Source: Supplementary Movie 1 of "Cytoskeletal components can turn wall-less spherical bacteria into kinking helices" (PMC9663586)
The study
The authors put genes for cytoskeletal proteins of the wall-less bacterium Spiroplasma citri (five MreB isoforms and the protein fibril) into another wall-less bacterium, Mycoplasma capricolum, in different combinations, and compare cell shape, movement and internal filaments.

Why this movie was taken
It shows the donor species itself, S. citri strain GII-3 (named on the opening title card), without added genes, as the reference for the engineered cells. Cells were grown in SP4 medium, diluted in fresh medium and filmed live in a sealed liquid layer about 15 µm thick between two slides. Imaging is darkfield with a 60x objective: there is no stain or fluorescent label, and cells appear bright on a dark background because they scatter light. There is a single panel. Small cells in liquid are also subject to Brownian motion and can drift out of focus. Videos were recorded at 10 to 30 frames per second; the exact rate here is not given, and many frames in the file are repeats. Scale bar 5 µm.

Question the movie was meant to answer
What shape do S. citri cells have in liquid medium, and how do their shape and position change over time?

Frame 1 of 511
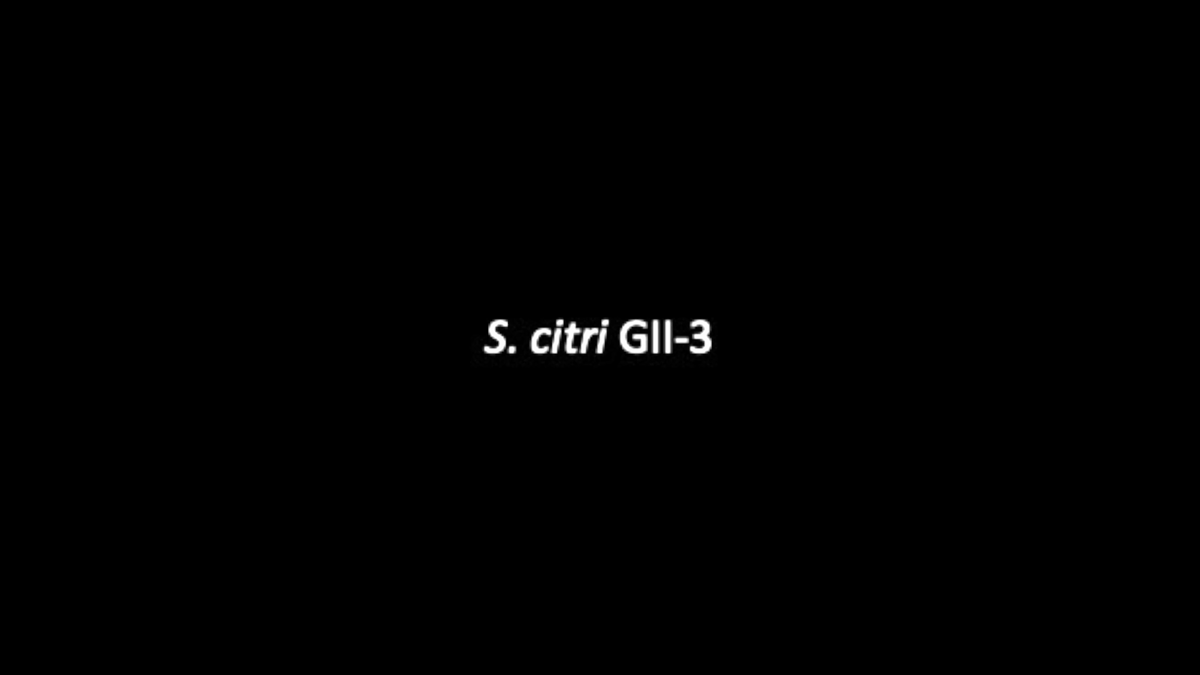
Spiroplasma citri is a plant-pathogenic mollicute, carried by leafhoppers into phloem, that has lost its peptidoglycan wall. A single membrane surrounds the cell, so its shape must be imposed from inside. Earlier work describes a helical cell, only about 0.2 µm thick and a few micrometres long, with an internal ribbon running along the shortest helical path. That ribbon contains fibril, a protein restricted largely to spiroplasmas, and MreB, an actin-like ATPase of which S. citri has five isoforms. Spiroplasmas have no flagella. In published work they swim by switching the handedness of the helix at one end and passing the resulting kink along the body, which rotates the cell segments and pushes against viscous liquid. How fibril and the MreBs share the work of holding and switching the helix is the question behind the study.

This movie sets the natural reference: whether unmodified cells in liquid are helical, and whether they bend, kink and travel in ways that Brownian jostling, which moves a cell without actively reshaping it, would not explain. The opening frame only names the strain, S. citri GII-3; no cell is visible yet, so the state of shape and motility remains unknown.

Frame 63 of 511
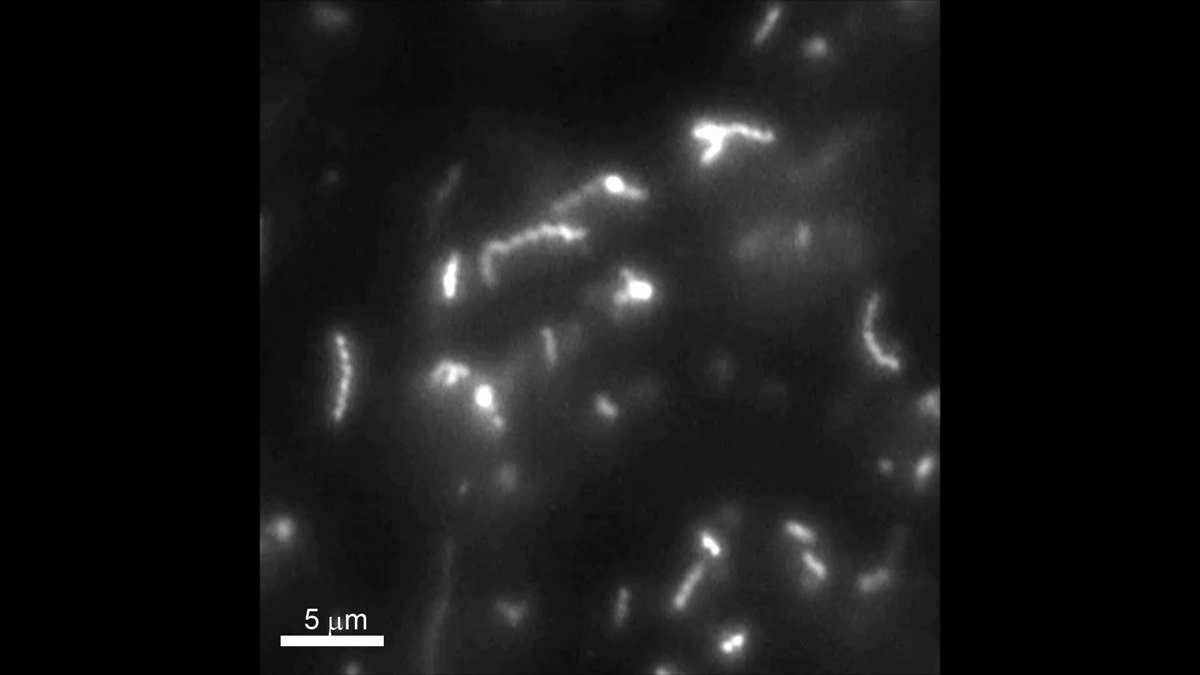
The unmodified S. citri cells hold a long, thin, coiled form in free liquid, so something inside is shaping the membrane: without a wall, surface tension and turgor would otherwise tend to round the cell up. The clearest cell, lying alone, is about 4 µm long and carries regularly spaced bright points along a gently curved axis, as expected if successive turns of a helix scatter light in turn. Shorter cells of 1–2 µm may be younger, or longer ones seen tilted.

Several helices are also bent: one of roughly 6–7 µm turns sharply near one end, and another curves into a hook. These could be kinks between segments of opposite handedness, but darkfield does not reveal handedness, and a single moment cannot separate a travelling kink from a fixed bend. Some cells bear a compact bright body, perhaps a swollen region or attached material, and the branched form is probably touching or overlapping cells. Motility remains untested.

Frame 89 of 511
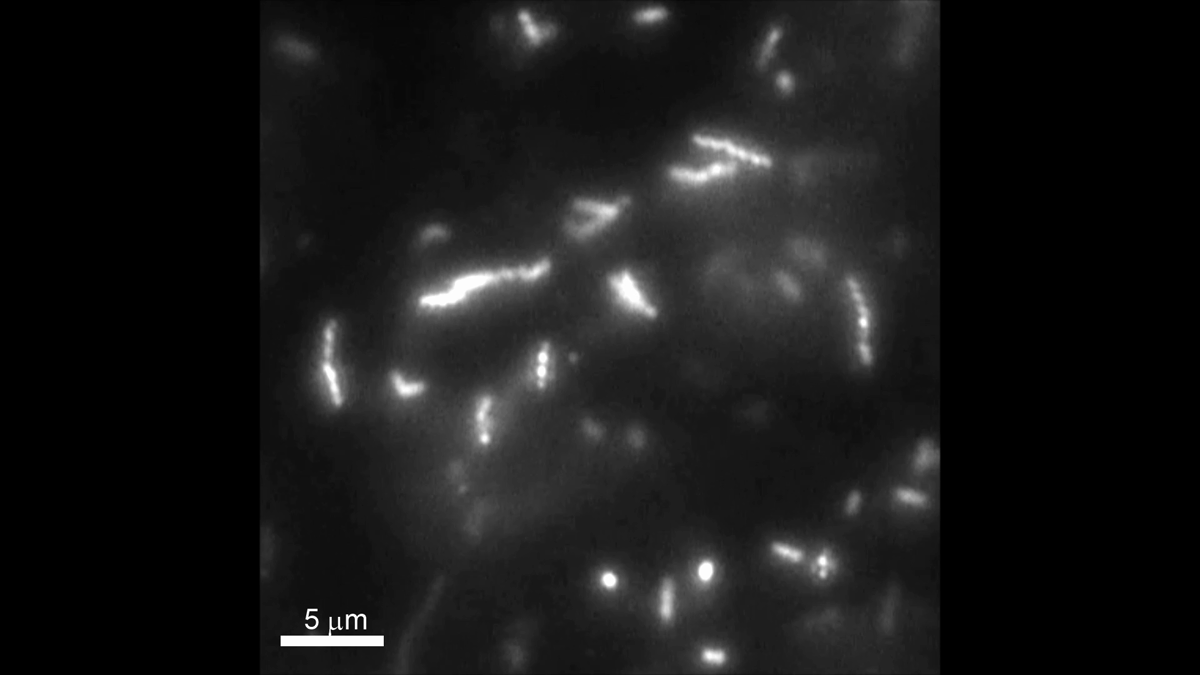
The S. citri cells keep their helical form while repeatedly bending and straightening, so the earlier hooks were not fixed deformities. The lone helix goes from nearly straight to bowed one way, straightens, bows the other way, then bends near one end and finally at mid-body, while its centre shifts by less than about 1 µm. The hooked cell also straightens and re-bends. A rigid curved cell rolling on its axis could seem to reverse its curve, but bends at changing positions suggest true flexing. Switching of the MreB–fibril ribbon is a probable driver, though thermal flexing is not excluded and no kink can be traced from end to end.

The branched form opens into two touching helices. At least one compact bright body also resolves into two arms, so it was probably overlapping or end-on cell segments rather than a swelling.

Cells are already being carried, too: those that can be followed move on average about 1.3 µm in one shared direction, while the lone helix barely moves. A common direction for cells lying at all angles points to liquid flow, probably faster at some depths than others, rather than to swimming.

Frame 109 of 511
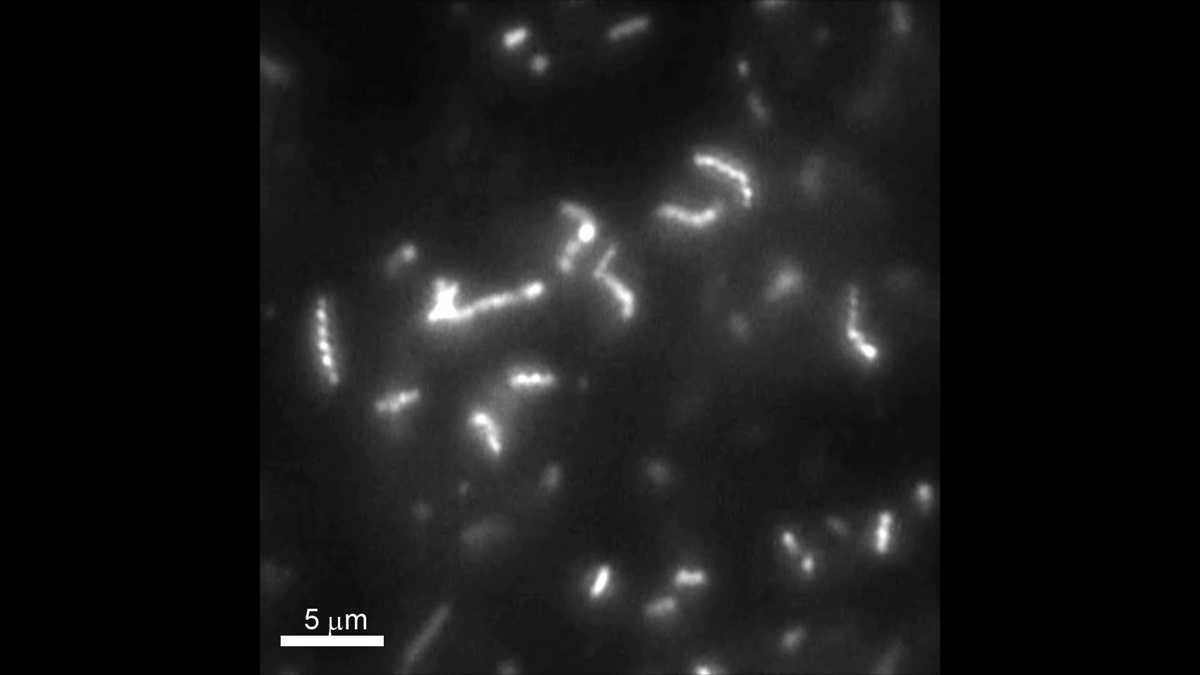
The S. citri helices keep reshaping at different places along the body. The helix that was hooked at the start bends near one end, nearly straightens, bends the opposite way near its other end, then folds below mid-body. This strengthens the case for active flexing, since a rigid curved rod rolling over would keep its bend in place. The order does not show a single kink running end to end, so kink propagation is still only a probable explanation. By contrast, the lone helix, of similar length, bends by less than about 30° and drifts about 1 µm, and a short, straight cell turns through roughly 90°, as Brownian rotation could do alone.

The compact body at the centre opens into an angled, beaded helix about 3–4 µm long, so it was probably folded or tilted. The 6–7 µm form briefly shows a gap and then a multi-armed clump, so my earlier reading of it as one long helix was probably wrong: it is likely overlapping cells. The touching pair separates by about 2 µm, but directed swimming is not established.

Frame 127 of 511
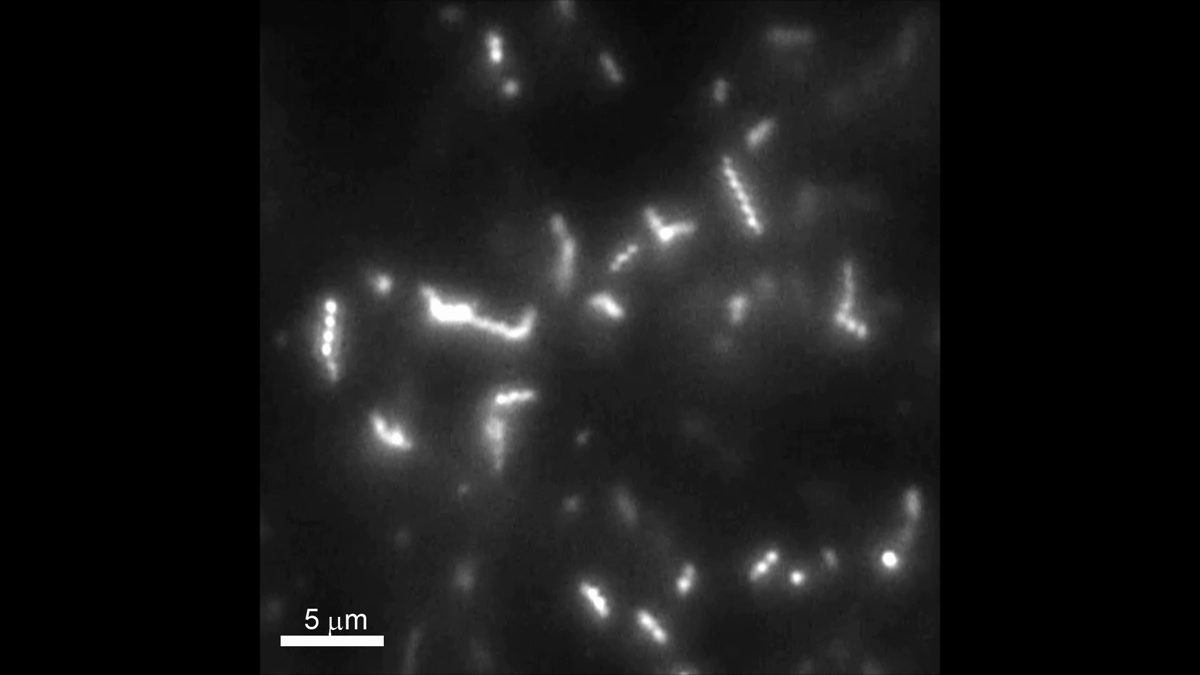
The S. citri cells keep reversibly reshaping their helices, now including the lone one that had bent least. It bends by about 30° at mid-body, then nearer its lower end, then near its upper end, and straightens again. The first two positions could be a kink running toward an end, as successive handedness switching in the MreB–fibril ribbon could produce, but the jump to the opposite end breaks the sequence, and thermal flexing remains possible.

Neighbours change in opposite directions: a bowed helix about 4 µm long relaxes into a straight row of evenly spaced beads, while the cell beside it straightens, bows and folds into a V. In the multi-armed clump, the long arm forms a small hook at its tip that then lengthens, while the short arms fold down alongside it. Its cells stay together, perhaps adhering.

The angled helix at the centre has parted into two short pieces about 2.5 µm apart, so I was probably wrong to call it one cell; two touching cells are the simplest reading. Cells again shift on average by about 1.3 µm in a shared direction, so drift with the liquid, not sustained swimming, accounts for most of the movement.

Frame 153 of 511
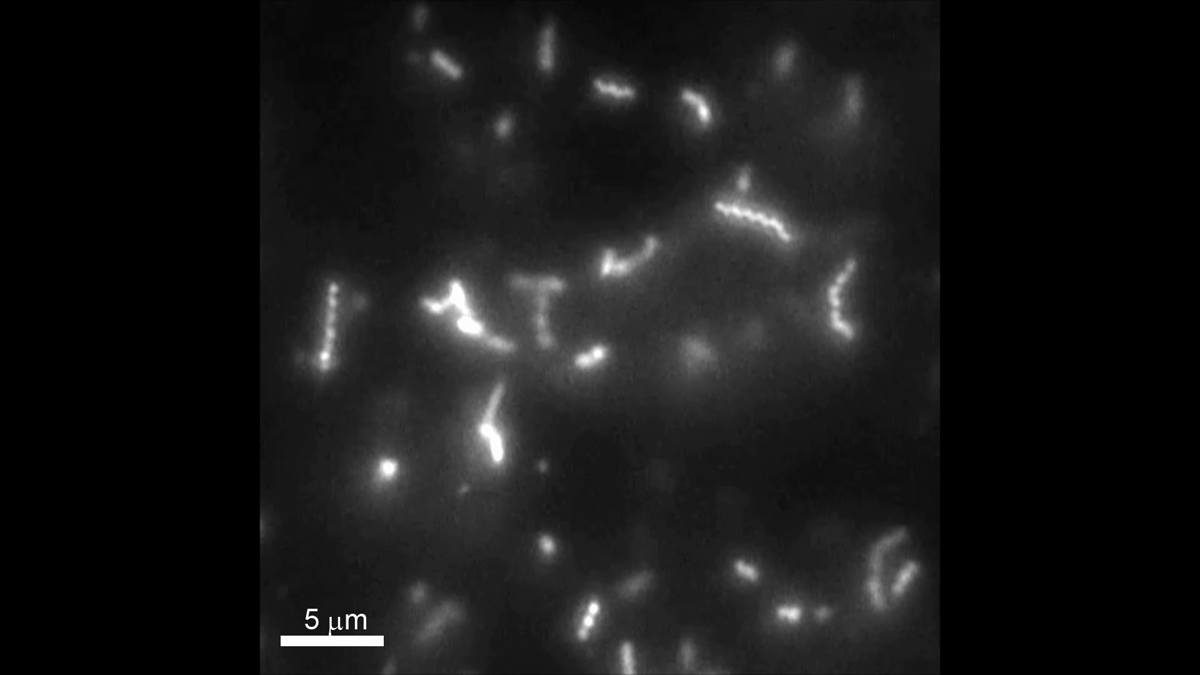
The S. citri cells go on bending and straightening, but not in step. The isolated helix by the edge of the group, bowed earlier, stays straight with its turns evenly beaded, while the V-shaped cell opposite straightens, bows one way, straightens again and then bows the other way into a C with two bends. Because neighbours share the same warm liquid, such unequal behaviour hints at switching inside each cell, probably of the MreB–fibril ribbon, though differences in stiffness or viewing angle could contribute. In the clump, the long arm's hook gives way to a gentle curve, then a sharp mid-arm bend, then a nearly straight arm. The bend does not move steadily, so it is no clear propagating kink.

Compact shapes interconvert with rods: one bright body lengthens into a helix while another cell shrinks to a spot, as expected from cells turning end-on or folding. The T-shape forms as two cells overlap. Sustained swimming is still not evident.

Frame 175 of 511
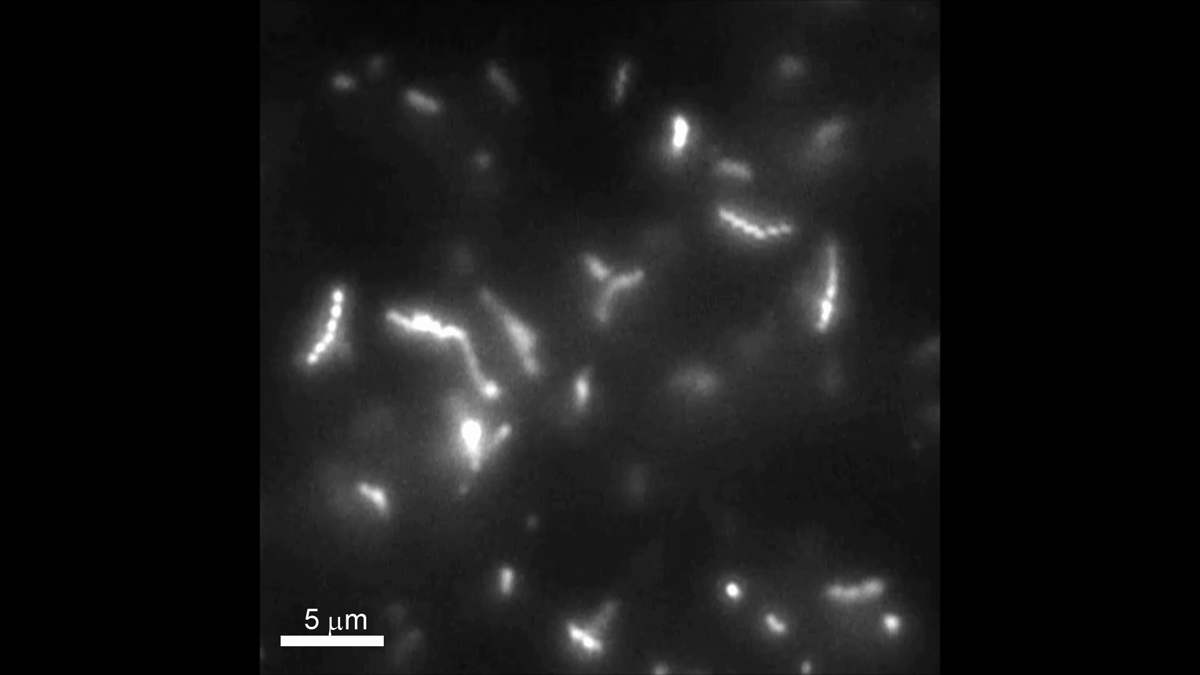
The S. citri cells keep reshaping, and one helix keeps its bend mostly near one end. The C-shaped helix folds into a V; the bend then shows as a small foot at the lower end, moves back and forth within the lower half, and the foot flips to the other side before the cell straightens. A bend at mid-body follows, and the cell straightens once more. Repeated handedness switching of the MreB–fibril ribbon from one end would look like this, but the return to mid-body means that no kink is seen to run off, and rolling could produce the flip. Its neighbour, straight or gently arched before, bows the opposite way, while a short helix near the group's edge stays straight and merely turns through roughly 60–90°, as Brownian rotation could do.

In the clump, two beaded arms swing together and lie side by side, while the long arm holds a right-angled foot, then straightens. The T's arms also fold together without parting, so I now think its cells are probably attached, not just overlapping. The central V opens into a three-armed form, suggesting two touching cells. Cells shift about 1–2 µm, mostly in the shared direction, so directed swimming remains unproven.

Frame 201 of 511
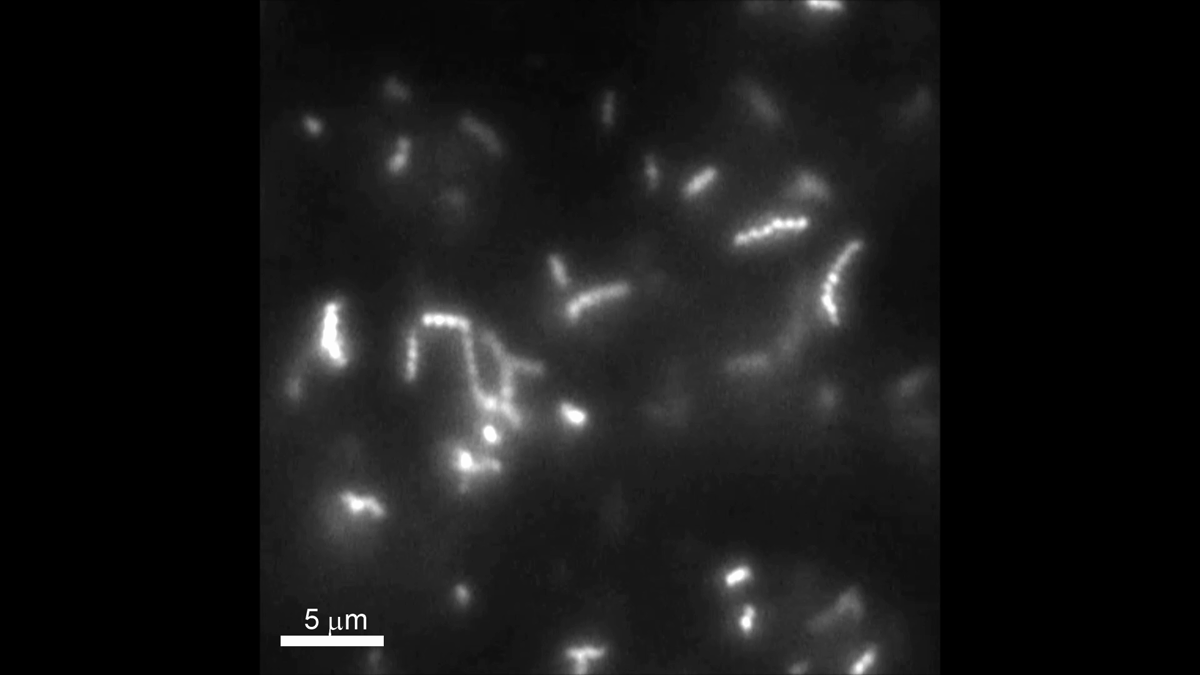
The S. citri cells fold into straight segments joined by sharp corners, as expected if different stretches of the internal ribbon hold different helical states. In the clump, a long beaded helix goes from a smooth curve to a corner about 2 µm from one end. The corner then tightens toward a right angle without travelling, so it looks more like a held kink than a propagating one, though an attachment at its other end could help force the fold.

The central three-armed form separates into a short cell and a helix of about 3 µm, supporting my two-cell reading. The longer cell passes from a hook to an inverted V to nearly straight. The rightmost helix bends sharply near its lower end, bows, straightens and bends again at mid-body, while its neighbour flips its curve quickly, then stays mostly straight.

A short helix parts from the clump's long arm, so that side-by-side contact was temporary. Cells reshape strongly yet still move little, so directed swimming remains unshown.

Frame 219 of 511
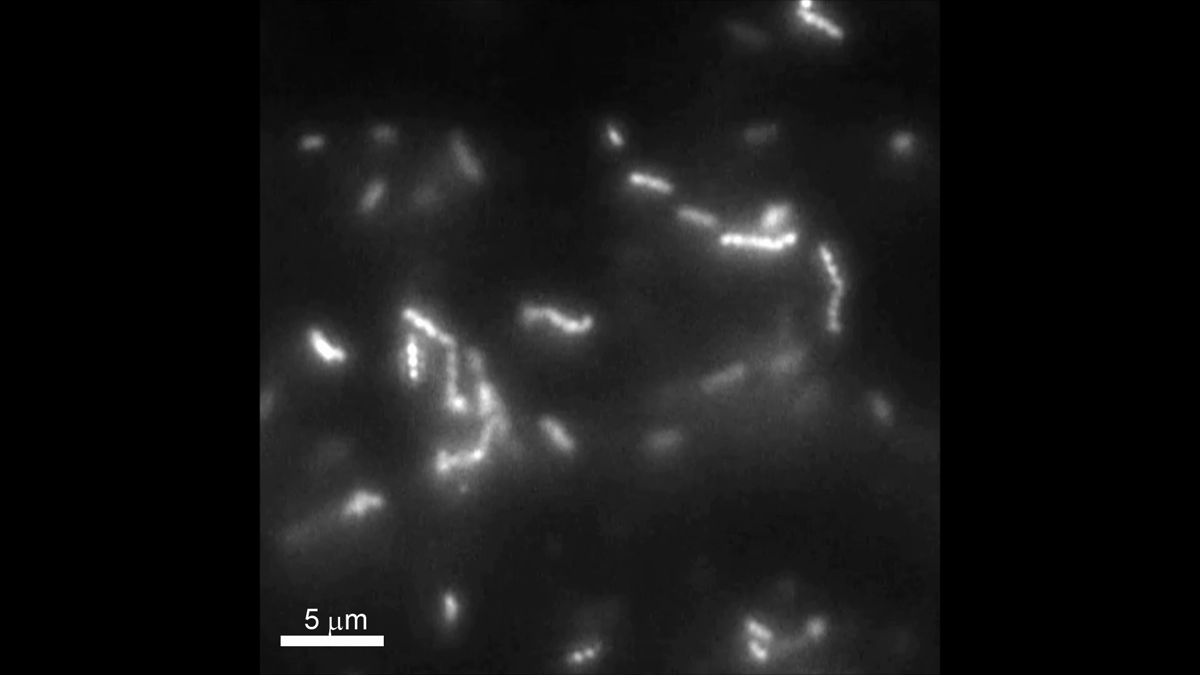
The S. citri cells keep bending reversibly, and one fold now looks less dependent on outside restraint. The clump's long helix keeps its corner about 2 µm from one end while its far end stays bent toward its neighbours, then pulls clear, leaving a visible gap. The corner opens from near a right angle but persists, so I was probably giving attachment too much weight: the internal ribbon may hold this kink itself, although contact out of focus is possible.

The rightmost helix is bowed, nearly straightens, folds into a V and straightens again, then bends the opposite way at mid-body. The central helix hooks one end, straightens and hooks that same end again, as repeated switching there could produce. Its short companion, briefly a spot as if end-on, then lines up with it into an S-shaped form; my two-cell reading stands, but they probably never fully separated.

The centres of the cells I can follow shift by only about 1–2 µm, so reshaping is still not yielding clear directed swimming.

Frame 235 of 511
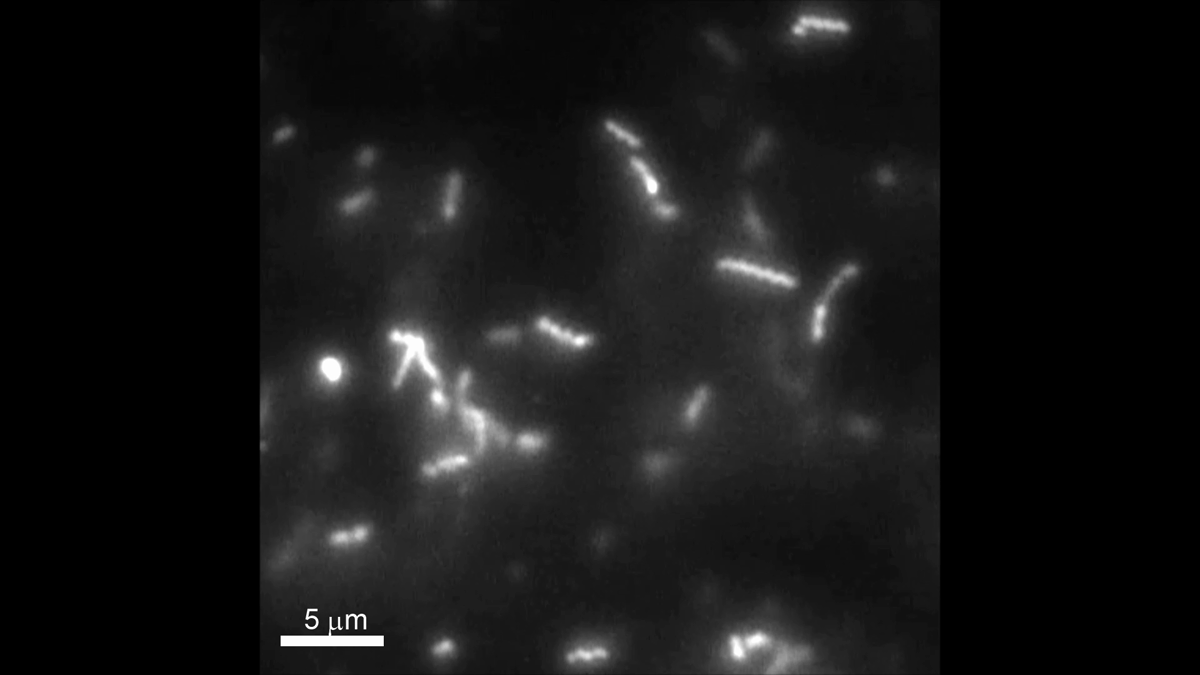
The S. citri cells bend at shifting points along the helix while staying largely in place. The rightmost cell is the clearest: its mid-body bend is followed by one near the upper end, then by a small foot at the opposite end, and finally by a bow the other way. Successive local switching of the MreB–fibril ribbon could do this, but the bend jumps rather than travelling steadily. Its neighbour soon straightens and stays straight, merely tilting and drifting about 1.5 µm, as a passive helix could.

In the clump, the long helix's corner opens to a smooth curve, then a bend appears only about 1 µm from the upper end. The held kink was therefore reversible, or moved endward; a short cell touching there blurs the reading. The lower foot shrinks to a bright spot, then reappears as a rod, probably tipping end-on.

The central helix folds into a V, arches, and nearly straightens. A clear gap now separates it from its companion, so I was probably wrong that they remained joined. Directed swimming is still not evident.

